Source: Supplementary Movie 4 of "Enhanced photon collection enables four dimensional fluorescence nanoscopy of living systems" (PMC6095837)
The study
The authors build a RESOLFT-type microscope that switches reversibly switchable fluorescent proteins (such as rsEGFP2 or Dronpa-M159T) on, off and into read-out with three patterned illuminations (405 nm on; 488 nm off and read-out). They film cells and tissues carrying markers of actin (LifeAct or chromobody), vimentin or the mitochondrial outer membrane.

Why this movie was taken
It belongs to a group of time-lapse recordings (Movies 4-7) in living cells, each 30-50 super-resolved frames at low light. It is a single panel; green through yellow to white most likely shows increasing fluorescence intensity. Labels count frames (1 to 50), not time. The file has more frames than the counter shows, so some may be repeats or additions. The caption names neither cell nor marker: the filaments could be vimentin-rsEGFP2 or an actin label, and this is unsure. Frame interval and scale are not given for this movie; the paper's recordings run at about 0.3-1.3 Hz over fields up to 50 × 50 µm.

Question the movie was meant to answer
What happens to the labelled structures, and to the fluorescence signal and visible detail, over repeated imaging of the same living cell?

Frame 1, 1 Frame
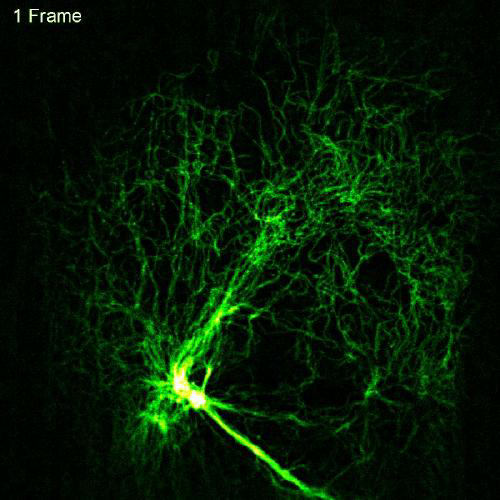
The cell has spread a cytoskeletal network through its cytoplasm that is most likely vimentin, an intermediate filament, although the label is not confirmed. Thin, curling, interwoven strands fan out from two very bright neighbouring hubs, whereas actin would more typically form straight stress fibres, a cortical mesh or protrusions at the edge.

In other cells, vimentin assembles into flexible filaments about 10 nm wide that bundle, cage the nucleus, position organelles and let the cell stretch without breaking. Kinesin and dynein carry filaments along microtubules, and subunits exchange slowly along their length, so over seconds to a minute or so I would expect bending and sliding more than wholesale rebuilding.

Here the filaments are gathered into a broad bundle that runs from the hubs and frays into a loose mesh, and into a dense cable leading away from the hubs on the other side, perhaps within a cell extension. The hubs are probably a perinuclear, centrosome-side accumulation, but without a nuclear or microtubule marker that is a guess, as is whether the filament-poor pocket beside them is the nucleus.

The experiment tests whether this network stays intact and resolvable as its fluorescent proteins are repeatedly switched. Dimming everywhere with unchanged architecture would suggest switching fatigue or bleaching, while local rearrangement would indicate filament dynamics. This frame is the baseline.

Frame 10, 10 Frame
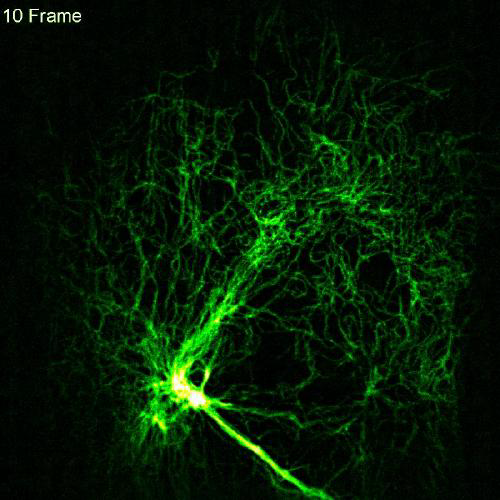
The network is rearranging locally while its main framework holds. The two hubs and the thick cable stay put, as expected if dense bundling and links to other structures anchor them. The looser filaments between them keep moving.

In the broad bundle leaving the hubs, strands shift and intermingle without the bundle as a whole widening or fading, and the bright side branch partway along it gradually fades into its neighbours. Beside the hub, a thin strand comes to arch across to the short spur early on and stays there, enclosing a small gap. Farther out, individual filaments bend and shift, but the mesh keeps its general layout.

Such bending and regrouping of existing strands fits flexible vimentin pushed by motors, microtubules or actomyosin flow better than disassembly and regrowth, though filaments moving through the focal plane could contribute. Fine strands remain resolvable and no region of the cell fades relative to another, so ten frames of switching have caused no uneven signal loss or network collapse. The brightest structures sit at nearly the same display level in every frame, as if contrast were reset each time, so an even loss across the cell could go unseen.

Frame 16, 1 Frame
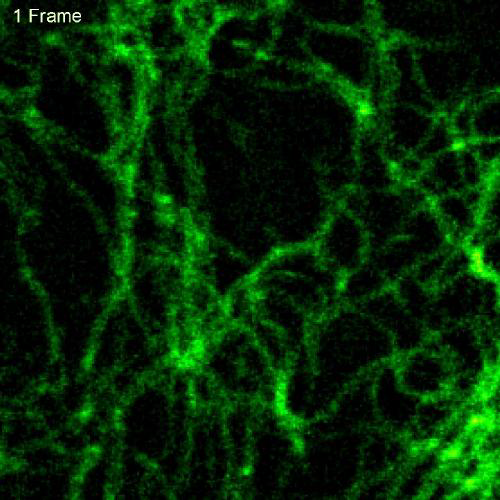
The cell has not reorganised here. The movie returns to its first frame and enlarges part of the loose mesh beside the broad bundle, so the abrupt change and the lower brightness say nothing about filament loss or bleaching.

At this scale the mesh is built of strands that run together, part again and cross at brighter nodes. Two roughly parallel strands run along one side, one forking at its end, while a curved strand links a dense node to the rim of a large filament-poor space. The brighter stretches probably hold several overlapping or bundled filaments, since a single filament about 10 nm wide is too fine to resolve here. The smooth bends and small loops still favour vimentin over actin. Unlabelled organelles may fill some of the gaps, but that is a guess.

The node, curved strand and large gap remain recognisable in the wide view at frame 10, so this part of the scaffold outlasts the smaller shifts described earlier. This is the close-up baseline for filament movement and signal.

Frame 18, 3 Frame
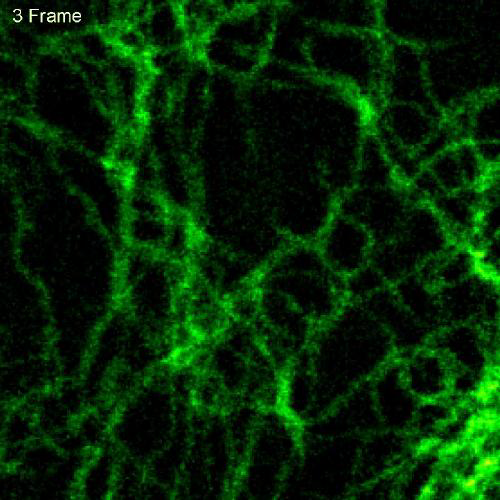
The filaments are shifting sideways and regrouping within a mesh whose main junctions hold. The dense node loosens from a compact clump into an oblique band in line with the curved strand. That strand keeps its path at first, then dims and straightens as a short spur appears beside it at the rim of the large gap. Its neighbour becomes a clearer, rounder loop, and on the far side of the gap a curved strand appears by frame 2 and stays where there had been only fragments.

If this movie runs at the paper's rates, these changes took only seconds, too fast for much slow subunit exchange. In U2OS cells, vimentin filaments mostly jitter within corrals about 80 nm wide over seconds, and active forces become evident over minutes (PMC12127793), so passive jostling may account for part of this; tugging by motors or organelles, or slipping through the focal plane, could add to it. The short bright hook and the dense bundle hold position, so local anchoring or bundling probably limits the movement. The dimmed strand sits beside stable ones, which argues against bleaching.

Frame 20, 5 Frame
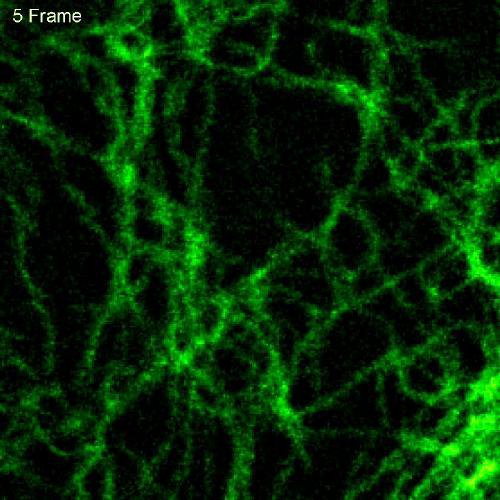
The filaments now regroup most along the far rim of the large gap, where they seem to shift from one path to another. The faint, kinked rim strand fills in at frame 4 and by frame 5 runs as one smooth curve from the bright junction to the small loop. Over the same frames, the neighbouring diagonal strand loses its clear link to that junction and turns patchy. Sideways slip or unbundling of existing filaments could explain both, though some may be leaving the focal plane.

The small loop stretches into a larger oval, a nearby arch flattens into a straight strand, and the hazy strand below becomes thin and taut. This suggests local pulling, perhaps by motors or along microtubules, but neither is labelled. The dense node opens into a small loop, and the bright hook, though still in place, loosens slightly.

Gains beside losses, with the dense bundle still bright, again favour rearrangement over bleaching.

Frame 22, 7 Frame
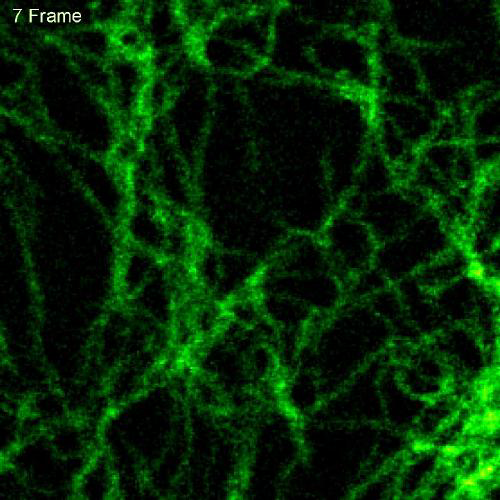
The filaments keep switching between slack and drawn-out shapes, and some of the regrouping is reversing. At the far rim of the large gap, the diagonal strand regains its link to the bright junction by frame 7, while the rim strand that had filled in becomes thinner and kinked. The shift between paths described earlier was therefore not lasting, and filaments moving in and out of focus or trading places within shared bundles now look more likely than a permanent rerouting.

Beside the dense bundle, a straight connecting strand bends into an S at frame 6 and largely straightens by frame 7 with both ends still attached, as a flexible filament briefly pushed or slackened would. Motors or passing organelles may do this, but neither is labelled. The ring next to it loosens along one side into finer strands, whereas the small loop by the central node closes into a compact oblique bundle.

The main junctions hold, so the scaffold outlasts these movements. The steady brightness of the dense bundle does not exclude fatigue, because contrast seems to be reset in each frame.

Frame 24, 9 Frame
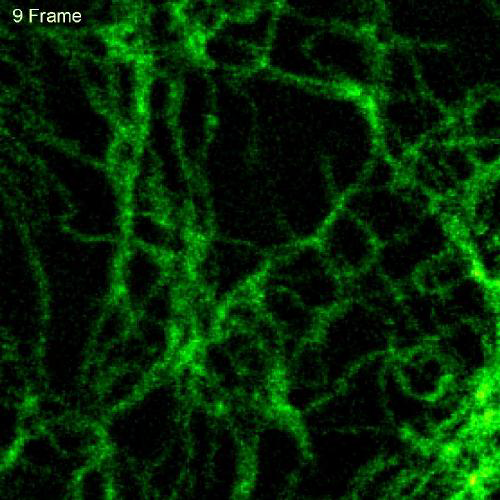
The filaments are trading straight paths for curled ones, as slender, flexible strands would if tension on them rises and falls locally. The clearest case is the long strand that ran into the mesh from the bright strand at the frayed end of the broad bundle. It breaks into patches at frame 8, and by frame 9 a small loop sits beside that bright strand where its near end had been. The filament may have slackened and curled, or different filaments may have moved into focus; actual severing cannot be shown.

Beside the pair of roughly parallel strands, an oblique side strand gives way to a sharply bent one at frame 8 that lies mostly sideways by frame 9, perhaps the same filament swinging about its attachment. The connecting strand that had straightened bows again, still joined at both ends, while its neighbouring ring regains a clean curl. The kink on the large gap's rim, by contrast, straightens at frame 8 and stays so.

Thin strands remain resolvable, so repeated switching has not yet cost visible detail in this part of the mesh.

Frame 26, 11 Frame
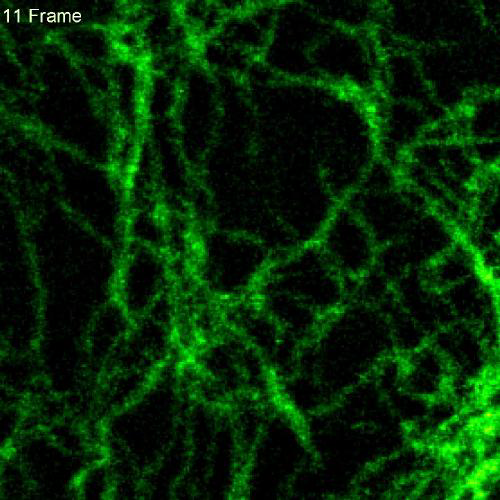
The mesh keeps remodelling by bending and regrouping, and one side strand beside the pair of parallel strands now reverses its earlier change. The strand that had come to lie sideways runs obliquely again by frame 10 and stays so, which strengthens the idea of a flexible filament swinging about an attachment, though exchange between filaments in focus remains possible.

The curl beside the dense bundle moves the other way. It opens and fades along its arc at frame 10, then becomes an irregular, angular cluster by frame 11, as if its strands slackened, separated or tilted out of focus. The long strand feeding that area straightens, and a short bent bundle nearby becomes a straight oblique one by frame 10. Local pulling would explain these straightenings, but no motor is labelled.

Near the central node, the curved gap-rim strand loses its broad direct link and ends in a downturned stretch with a fainter sideways connection. Strands close to these losses keep their signal, which favours local movement over bleaching.

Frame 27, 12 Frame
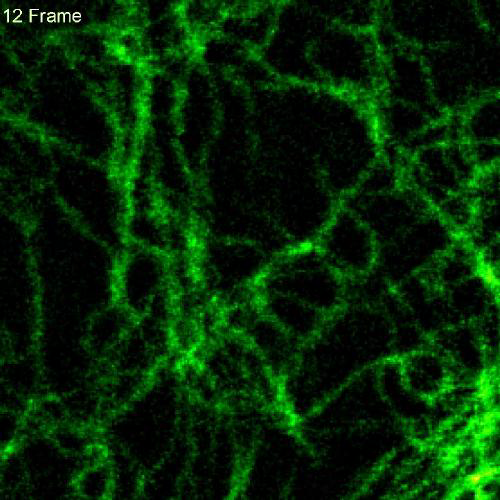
The filaments beside the dense bundle curl up again within a single frame. The angular cluster becomes a rounded ring, fed by a strand that now arches smoothly into it and sends a thinner curved branch alongside. Such a quick return to a curl seen earlier in the same place makes lasting breakage or disassembly unlikely. More plausibly, persistent strands slackened and regrouped, or tilted back into focus. They may be bending around an unlabelled organelle, but that is a guess.

The same shift toward curves appears elsewhere: the gap-rim strand bows into a smooth, brighter arc toward the central node, its neighbouring loop rounds up, and on the side of the mesh away from the dense bundle a hooked strand closes into a small ring. Falling local tension or a slight focal shift could produce this.

Part of the dense bundle separates into roughly parallel strands, consistent with loosening of bundled filaments. Their clear separation shows that fine detail still survives the repeated switching.

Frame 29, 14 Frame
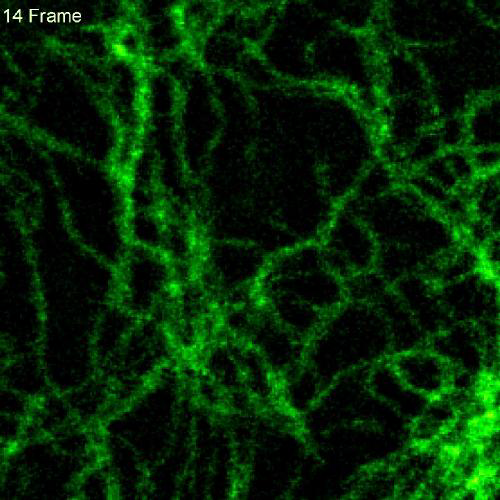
Filaments are now curling in some places and straightening in others, so the shift toward curves at frame 12 was not a lasting, network-wide relaxation. The ring beside the dense bundle loses part of its arc at frame 13, then returns as a wider, flatter oval. Its thin side branch shortens and bends into a hook that runs along the ring, and the arched feeding strand becomes slightly wavy. The small ring that had formed away from the dense bundle collapses at frame 13 into a straighter, forked strand, while on the outer side of the parallel strands a short diagonal strand bows outward with its lower end still attached. Opposite changes this close together fit local pushes and pulls, probably from motors or passing organelles, better than one uniform focal shift.

The bright stretch of the gap-rim arc thins at frame 13 but stays continuous, as if overlapping filaments slid apart. The parallel strands in the dense bundle merge again into a tangled mass, so their separation was transient. Neighbouring strands keep their brightness, so bleaching does not explain these local losses.

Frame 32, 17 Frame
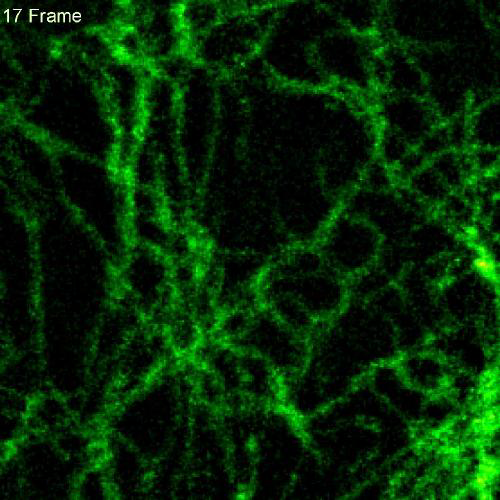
Several slack filaments are drawn out straight over these frames and stay that way. Beside the dense bundle, the ring's hooked side branch opens by frame 15 into a long diagonal strand that reaches the bundle's edge. The arched strand feeding the ring keeps its curve at first, blurs at frame 16 and is straight by frame 17, while the ring narrows. Next to the pair of parallel strands, the thin kinked strand bordering the large gap also becomes nearly straight from frame 15.

Pulling toward anchored ends would explain these changes, probably by motors along microtubules or by cytoplasmic flow, though neither is labelled. The tension must be local, because the loop beside the central node closes into a rounder ring at the same time.

A spot on the bright strand at the frayed end of the broad bundle brightens at frame 15 and stays bright, perhaps as filaments pack closer there. Some thin strands look fainter and grainier; a slight signal loss is possible, but with contrast apparently reset in each frame its size cannot be read.

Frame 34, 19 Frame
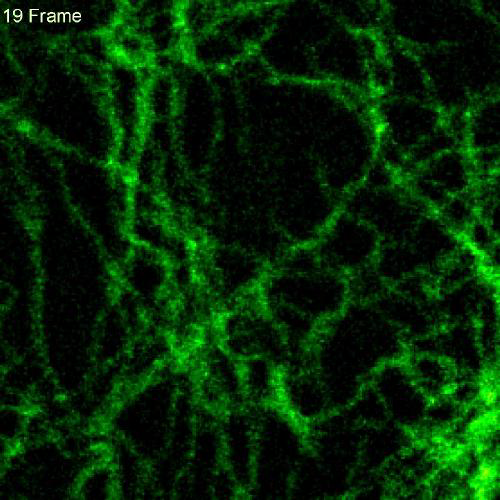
The straightened filaments slacken again, so the tension inferred earlier was short-lived. The strand feeding the ring beside the dense bundle sags at frame 18 and becomes an S-shaped curve by frame 19, still joined at both ends. Its side branch, which had reached the bundle, bows and then shortens to a stub, either retracting or slipping out of focus. The ring thins along its arc while one side gathers into a bright spot, perhaps where strands overlap.

Elsewhere filaments tighten: the upper rim of the large gap draws into a thin, nearly straight strand, and the bright strand at the frayed end of the broad bundle becomes a smoother line. Near the central node, the small closed loop opens into a wider hook.

The bright spot on that frayed end is gone by frame 18, so the close packing suggested earlier was transient and not a lasting bundle. That loss is local and fine strands remain resolvable, which favours filament movement, probably motor-driven or by jostling, over bleaching.

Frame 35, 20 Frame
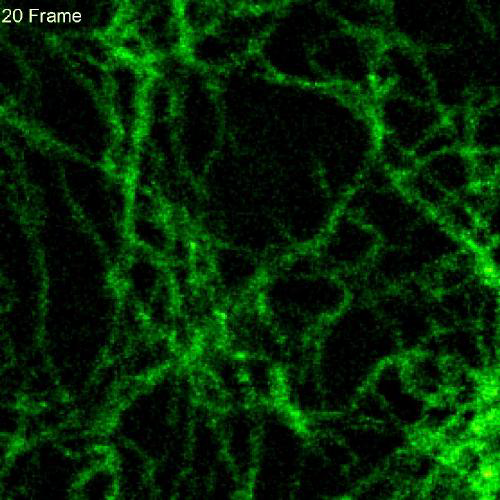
The filaments around the central node lose their orderly curves within one frame, probably because overlapping strands separate or tilt out of focus. The wide hook that had just opened there keeps its upright side, but its lower arc is reduced to separate bright patches. This cannot be called severing, because several curves in this mesh have faded and reappeared.

Beside the dense bundle, the ring loosens into an irregular mesh and its bright spot is lost. Its S-shaped feeding strand becomes a steep arch that meets, through a faint link, a thin, straight stretch at the short bright oblique bundle where its other end attaches, so slack seems to be gathering toward the ring while that end is drawn taut. Local pushing and pulling could do this, though its source is unlabelled.

The gap-rim strand keeps its path and a short spur appears at the far rim junction. Nearby strands keep their signal, so local remodelling still explains these losses better than bleaching.

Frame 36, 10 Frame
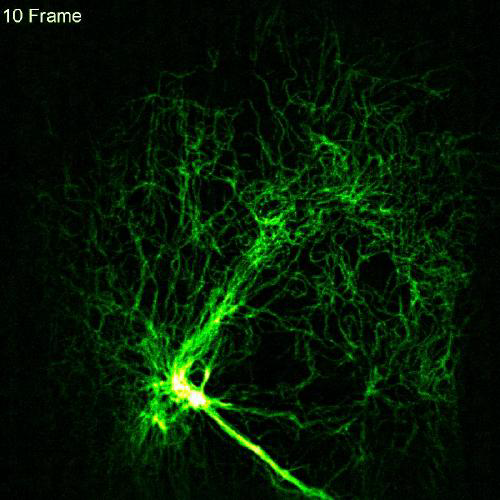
The cell has not rebuilt its network here: the movie returns from the close-up at frame 20 to the whole-cell view at frame 10, an earlier moment. The apparent rise in brightness and the denser filaments therefore do not show assembly or recovery of fluorescence.

The wide view does put the close-up in context. The restless strands belong to the loose mesh beside the broad bundle, while at this scale the cell keeps the two bright hubs, the bundle and the thick cable as a continuous framework. The thin strand arching from the hub to the short spur still encloses its small gap. Filaments packed together in the hubs and cable are probably held by many mutual contacts, whereas single strands or small bundles in the mesh can bend freely.

This is again the state after ten frames of switching, so it cannot show whether signal was lost later.

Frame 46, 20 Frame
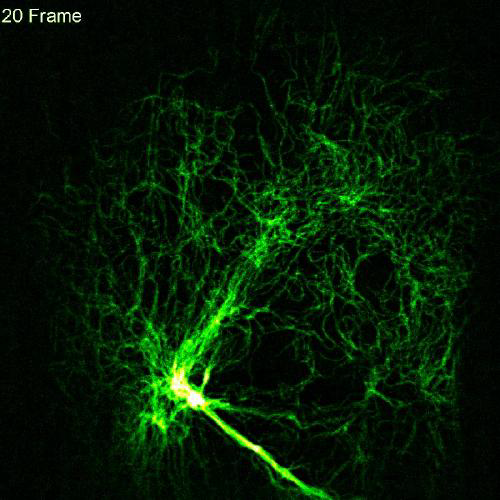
The cell keeps its overall scaffold while the broad bundle tightens along its middle stretch. By frame 20 its bright core there is narrower than in frames 1 to 10, although its strands together cover about the same width, probably because filaments slide into closer contact or leave the focal plane at the edges of the core. The hubs hardly move and the thick cable only begins to bow slightly at its middle, so dense packing and anchoring still seem to limit motion.

Where the side branch leaves the bundle, thin strands gather into a brighter, kinked piece that is clear by frame 15 and persists. Its gain fits existing filaments regrouping locally. Farther out, the rim of a filament-poor pocket grows rounder, perhaps moulded around an unlabelled organelle.

Strands in the middle of the imaged area are only about 5% dimmer than at the start relative to those nearer its edges, so any uneven bleaching or switching fatigue is still small; an even loss would be hidden if contrast is reset in each frame. Fine filaments remain resolvable and the network shows no collapse.

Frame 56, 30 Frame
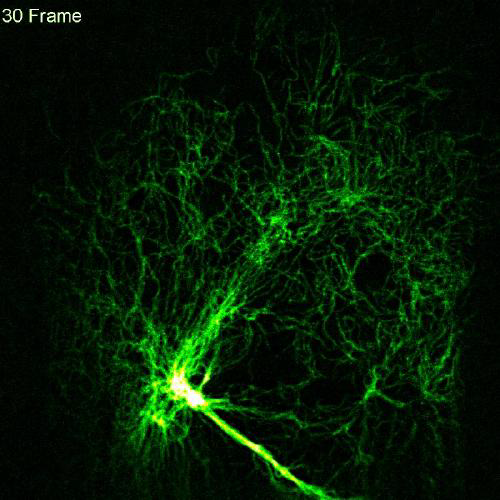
The bright core of the broad bundle spreads back to about its starting width and dims by roughly a quarter from frame 20, while the hubs stay anchored and the thick cable bows a little more. By frame 30 the stretch beyond the side branch shows faint, roughly parallel strands, and the part nearer the hubs also looks more finely split. The bundle as a whole is no wider than at the start, so strands losing contact with one another, fading of their label and filaments leaving the focal plane could each produce the frayed look; none of these needs disassembly.

The side branch loosens too: its kinked piece dims from about frame 25 and is a small, weakly connected patch by frame 30, so the regrouping I described as persisting did not last. By contrast, the small star-shaped junction on the far side of the large filament-poor area gains brightness and clearer arms, probably as strands gather there. The rounded pocket keeps its shape, consistent with an unlabelled organelle occupying it.

Strands in the middle of the imaged area are now about 10-20% dimmer than at the start, whereas those near its margins look as bright or brighter. Such a regional pattern fits bleaching or switching fatigue that is stronger in the middle, or a slight focus tilt. The brightening junction shows that movement also contributes, and single strands remain resolvable.

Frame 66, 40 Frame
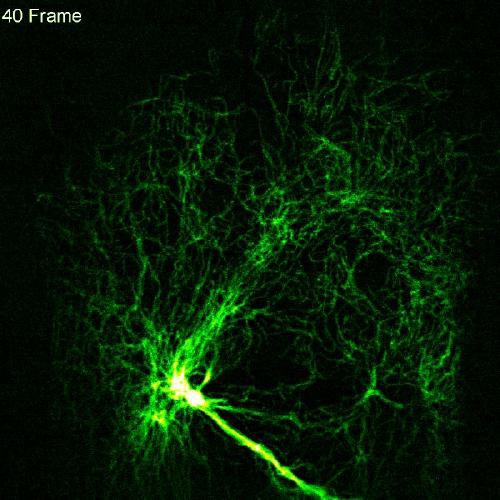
The broad bundle keeps roughly its starting width while its strands shift sideways, most clearly at its far end. Nearer the hubs it divides into finer strands, and a narrow gap is open by frame 40 near the base of the side branch. The side branch changes the other way: its weakly connected patch becomes a smoother, continuous arm joined to the bundle. The filaments there probably realigned or came back into focus, so the loosening at frame 30 was not a permanent detachment.

At the hub, the thin arch to the short spur stands out from about frame 35 and encloses a rounder gap, perhaps around an unlabelled organelle. The thick cable bows further at its middle while its hub end stays anchored, so even densely packed filaments can bend.

The star-shaped junction keeps its arms and becomes somewhat brighter still, so the gathering of strands there has lasted and is not a flicker. Strands across the middle of the imaged area are now roughly 15-30% dimmer than at the start while those near the margins are not, and grain is increasing. This fits bleaching or switching fatigue, or a slow focus change, on top of filament movement, yet the scaffold remains intact and many fine strands can still be traced.

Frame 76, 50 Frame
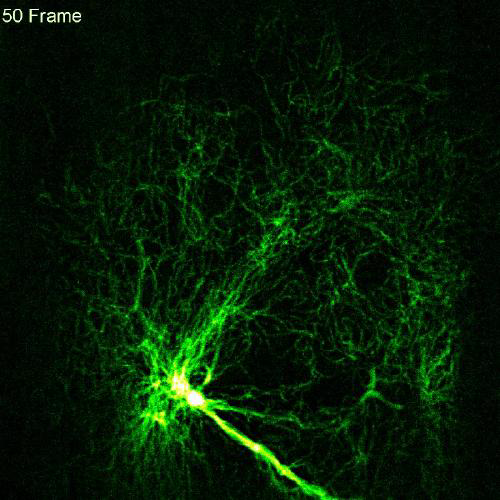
The filaments of the broad bundle separate a little more near the hubs. The strand rising from the short spur has run beside the bundle, with a small gap between them at its lower end, since the first frame. From about frame 43 it stands clear of the bundle farther up, so the gap reaches toward the base of the side branch. The strand probably bent or slid away from its neighbours, since nothing suggests new assembly. The bundle as a whole is at most about a tenth wider than at the start, so it has faded more than it has splayed. The side branch stays attached but thins into finer, spreading strands, so its smoother form at frame 40 was again temporary. The star-shaped junction keeps its arms but falls back to about its first brightness, and the rounded pocket, spur arch and thick cable persist, consistent with anchoring or dense packing.

Dimming is strong but regional: thin and thick strands alike in the middle of the imaged area, including the broad bundle, have lost about a third of their signal, whereas the margins and the cable look brighter and the hubs little changed. A loss shared by thin and dense strands fits bleaching or switching fatigue strongest in that region, or a focus tilt, better than filament movement. The brighter margins probably reflect contrast being reset in each frame, and the rising background and grain suggest an overall loss that cannot be measured here. After 50 frames, the living cell retains its scaffold and continues remodelling it, while many fine filaments remain traceable with more grain.

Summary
The cell holds a flexible filament network, most likely vimentin, around two bright hubs, a thick cable and a broad bundle that frays into a loose mesh. Vimentin is known from other cells to resist stretch and to be moved by motors and actomyosin. In U2OS cells its filaments mostly jitter within corrals about 80 nm wide over seconds, with active forces evident over minutes (PMC12127793). Here the hubs kept their place from frames 1 to 50, probably through dense packing and anchoring, while the cable slowly bowed at its middle. Strands in the mesh bent, straightened and regrouped from frame to frame. In the close-up (frames 1-20), a ring beside the dense bundle loosened by frame 11, re-formed at 12, flattened by 14 and loosened again by 20. Many such changes reversed, which fits movement of existing filaments, or passage through focus, better than disassembly. Over the whole recording the change was steady: fine structure ten frames apart correlates at about 0.8 and forty frames apart at about 0.5, with no sudden episode. The broad bundle tightened at frame 20, then faded without widening by more than about a tenth. A gap beside the strand rising from the spur was there from the start and lengthened late.

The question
The movie answers this partly. The labelled network stays intact and keeps remodelling. Wide views at frames 1, 10 and 50 share the same hubs, cable and rounded pocket, while close-up frames 5 and 14 show strands rearranging around lasting junctions. Signal loss can be judged only relatively, because bright display levels hardly change through the movie, as if contrast were reset in each frame; an even loss would not show. Strands in the middle of the imaged area dim relative to the rest by about 5% at frame 20, 10-20% at 30 and a third at 50, thin and thick alike, while the margins look brighter. Background and grain rise late, which suggests a real overall loss. Many fine strands remain traceable at 50, with fewer faint ones visible. Bleaching or switching fatigue, strongest where strands fade, probably contributes, but a focus tilt is not excluded, the hubs are near display saturation, and there is no unimaged control, scale or frame interval. Supplementary Movie 5, with straight actin-like fibres, also grows grainier at nearly steady displayed brightness. Resolution was not measured.

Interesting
1. Dimming is regional. The cable and margins look brighter at frame 50 while the middle of the network fades, so the cable's gain is probably a display effect more than filaments packing in. The pattern is fairly certain, its cause is not; unscaled intensities, z-stacks and a map of the illumination would separate bleaching from focus.

2. The thick cable bows progressively and stays bowed, while mesh changes often reverse. Slow pulling by attached strands, microtubules or cell movement could bend it, or compression along its length. The bend is small but consistent; perturb kinesin, dynein or actomyosin with microtubules co-labelled.

3. The star-shaped junction on the far side of the large filament-poor area brightens from about frame 28, peaks near 43 and returns to its starting level by 50, keeping its arms, and the rounded pocket persists as nearby strands move. The junction may be an attachment or crosslinking site that gathers and releases strands, and the pocket may hold an organelle. Persistence is fairly certain, identity is a guess; test with organelle, plectin and adhesion markers, and confirm the filament's identity by vimentin staining.

